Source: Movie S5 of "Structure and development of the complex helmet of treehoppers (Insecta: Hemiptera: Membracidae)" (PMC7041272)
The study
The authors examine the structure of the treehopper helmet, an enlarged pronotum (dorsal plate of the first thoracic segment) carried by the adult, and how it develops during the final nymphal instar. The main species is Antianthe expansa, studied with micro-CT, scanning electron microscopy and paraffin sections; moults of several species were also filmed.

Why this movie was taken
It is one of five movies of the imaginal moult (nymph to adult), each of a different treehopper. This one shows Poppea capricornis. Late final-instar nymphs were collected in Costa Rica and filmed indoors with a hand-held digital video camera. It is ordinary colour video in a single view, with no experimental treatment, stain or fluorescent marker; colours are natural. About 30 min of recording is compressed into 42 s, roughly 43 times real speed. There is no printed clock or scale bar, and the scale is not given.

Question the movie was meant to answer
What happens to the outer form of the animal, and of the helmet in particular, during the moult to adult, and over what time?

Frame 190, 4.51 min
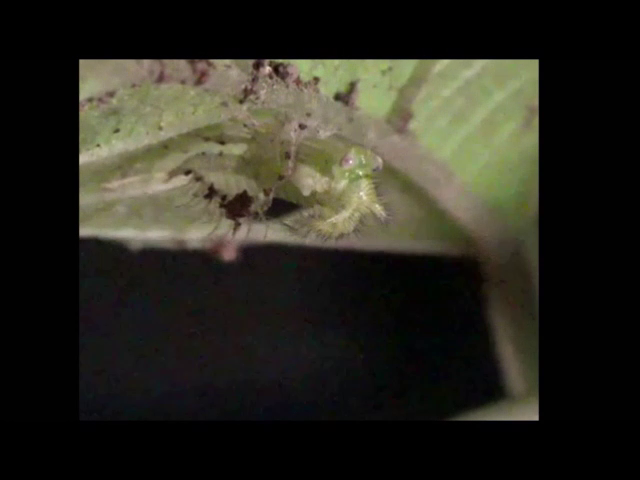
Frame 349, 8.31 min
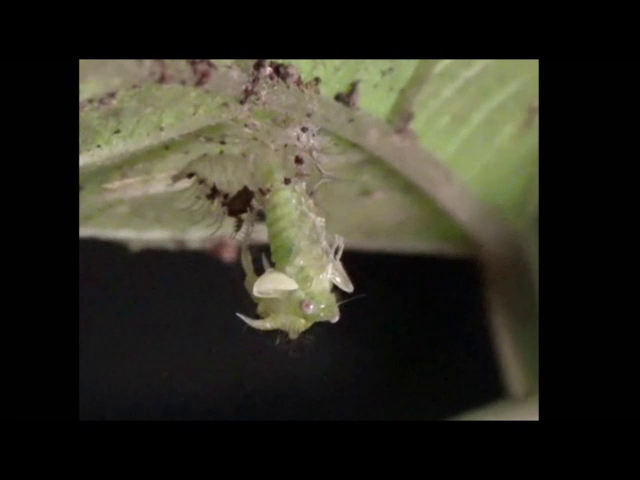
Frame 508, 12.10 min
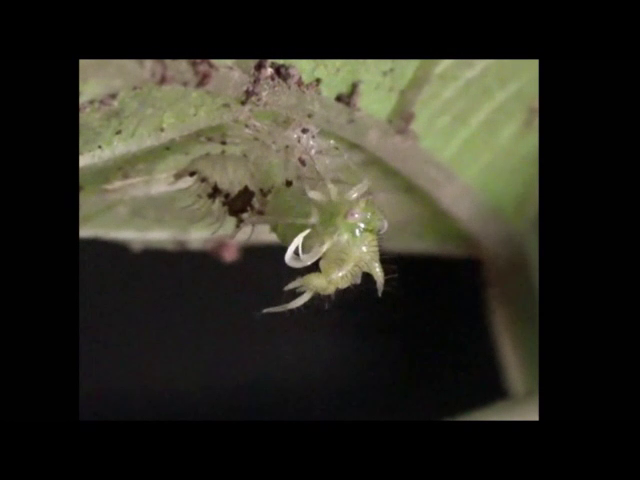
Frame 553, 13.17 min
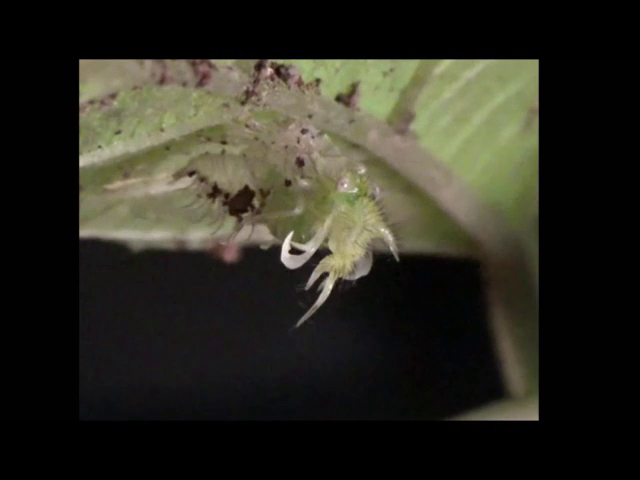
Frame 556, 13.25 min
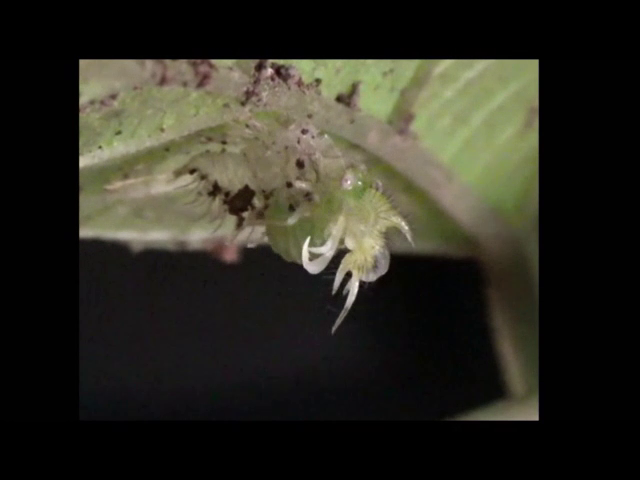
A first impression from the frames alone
Helmet parts take shape in separate stages with wing expansion between them. Frames: the near horn becomes a long smooth curve at about 5 to 6.5 min, while the abdomen is still in the skin. Horns and spines are drawn out by 13.17 min, when the wings are curled pads. The wings lengthen mainly from 13.3 to 19.4 min. The posterior base is still short and lumpy at 21.9 min and becomes smooth and round only after about 23 min. Inference: one pressurised body cavity would fill all parts together unless compliance, softening or access to haemolymph differs locally, so parts of a single pronotum seem to be controlled separately.

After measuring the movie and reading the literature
Treehopper helmet base swells after wings open
In one filmed treehopper becoming adult, the wings opened first and only then did the wrinkled rear base of its helmet swell smooth, while its horn barely changed; in three of four other filmed species most of the helmet's enlargement also came after the wings were nearly full length.

The causal claim cannot be tested here: pressure, stiffness and fluid flow were not recorded, and part of the first reader's evidence fails. The pale curved 'near horn' at 5-6.5 min in Poppea is the folded forewing, which can be followed through its loop until it opens as the wing blade. True horns and spines are out early, but may simply have been uncovered.

What remains is a late helmet base, in one Poppea. The near forewing grows from 87 px at 13.8 min to 171 px at 20.3 min, then stops. During this time the base stays yellow and wrinkled (yellow index 0.18-0.22). After 21.9 min the index falls to 0.05, the surface turns smooth and its lateral spine bases move apart from 32 to about 50 px; the far horn stays 38-41 px. A turn of the body does not explain it: between frames 919 and 1060 eye-to-horn distance falls 5% while the base widens 50%. The posterior process itself does swing, so the width may be exaggerated.

Most helmet enlargement follows nearly full wings in three of four other movies, one animal each. In Cladonota, wing length reaches 130 px at frame 353 when the helmet chord is 98 px, later 186 px. In Umbonia the wing is 158 of 165 px at frame 585 while the dorsal horn is 93 px, later 154 px. In Antianthe the wing is 147 of 155 px at frame 346 with the helmet 122 px, later 166 px; but the helmet had already grown from 98 px, so the phases overlap. Bocydium goes against a rule: its stalk is out before the wings, with only bulbs rounding late.

Passive unfolding under shared pressure is the best-supported account: stiff, furrowed or distant parts would open last. Cladonota's outward-moving front fits, and fixed beetle horns unfold when air is blown in (PMC5655322). Local gating remains possible but has no direct support.

The source paper proposes haemolymph in carinae and furrow-set expansion, and Fig. 4f-i pictures wings before helmet in Antianthe; in the text and figures I examined it does not state the order or describe Poppea's staging. Eight searches found no explicit account. What is new is small: a measured late base in one Poppea, and a five-movie comparison with one exception.

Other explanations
1. Separate local control (timed softening, valve or gated fluid): about 12%. For: parts of one pronotum change at different times in Poppea and Cladonota. Against: passive stiffness differences predict the same; no observation separates the two.
2. A new bout of air swallowing or pumping after the wings finish: about 13%. For: the base starts 1-2 min after the wing stops. Against: no visible measure; would not alone explain why the horn stays the same.
3. Sequence made only by body turns: about 3%. For: spines swing at f961-1060, jump at f850. Against: eye-horn distance falls 5% while base rises 50%; wing length doubles; loss of wrinkles and yellow. Swing of the posterior process alone could still exaggerate the width.
4. Horns and spines merely uncovered, not inflated early (about 60%, compatible with 1, 2 or the best explanation). For: they look formed when first visible and change little later. Against: early lengths are hidden or foreshortened.
5. Misidentification: shown for the early 'near horn', which is the forewing; it does not affect the late base.

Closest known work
Nearest: PMC7041272, the source (opened): same animals, same fold-and-extend idea, wing-then-helmet order pictured for Antianthe in Fig. 4f-i. Left as new: the measured late base in one Poppea, horn constant, and the comparison across five movies with one exception.
PMC5655322 (opened, passages): beetle horn unfolds by pressure, even after fixation; differs in being single-layered, at pupation, with no wing/helmet order.
PMC9174728 (opened, passages): folded treehopper pronotum expands at adult ecdysis; no sequence in the passages returned.
PMC3260216 (opened, passages): pronotal anatomy and ecdysial line; no inflation order in the passages returned.
PMC7806817 (not opened; abstract only): which folds give which shape change in beetle horn.
Stegmann 1998, cited by the source, was not available to me.

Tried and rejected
Near-horn inflation at 5-6.5 min: rejected, the object is the forewing. Automatic far-wing tip before about f673: contaminated by the overlapping spine. Total bright area: rejected, dominated by wings. Antianthe green area: supportive only; camera reframing continues to about f325 and the greenness threshold also responds to colour and turning, so my earlier note that reframing ends near f289 was wrong; landmark lengths were added. Bocydium stalk lengths (46, 47, 66, 60, 60, 75 px) are not monotonic, showing the limit of single-view lengths. No volume estimated. Eight searches found no paper stating this order, within open literature only.

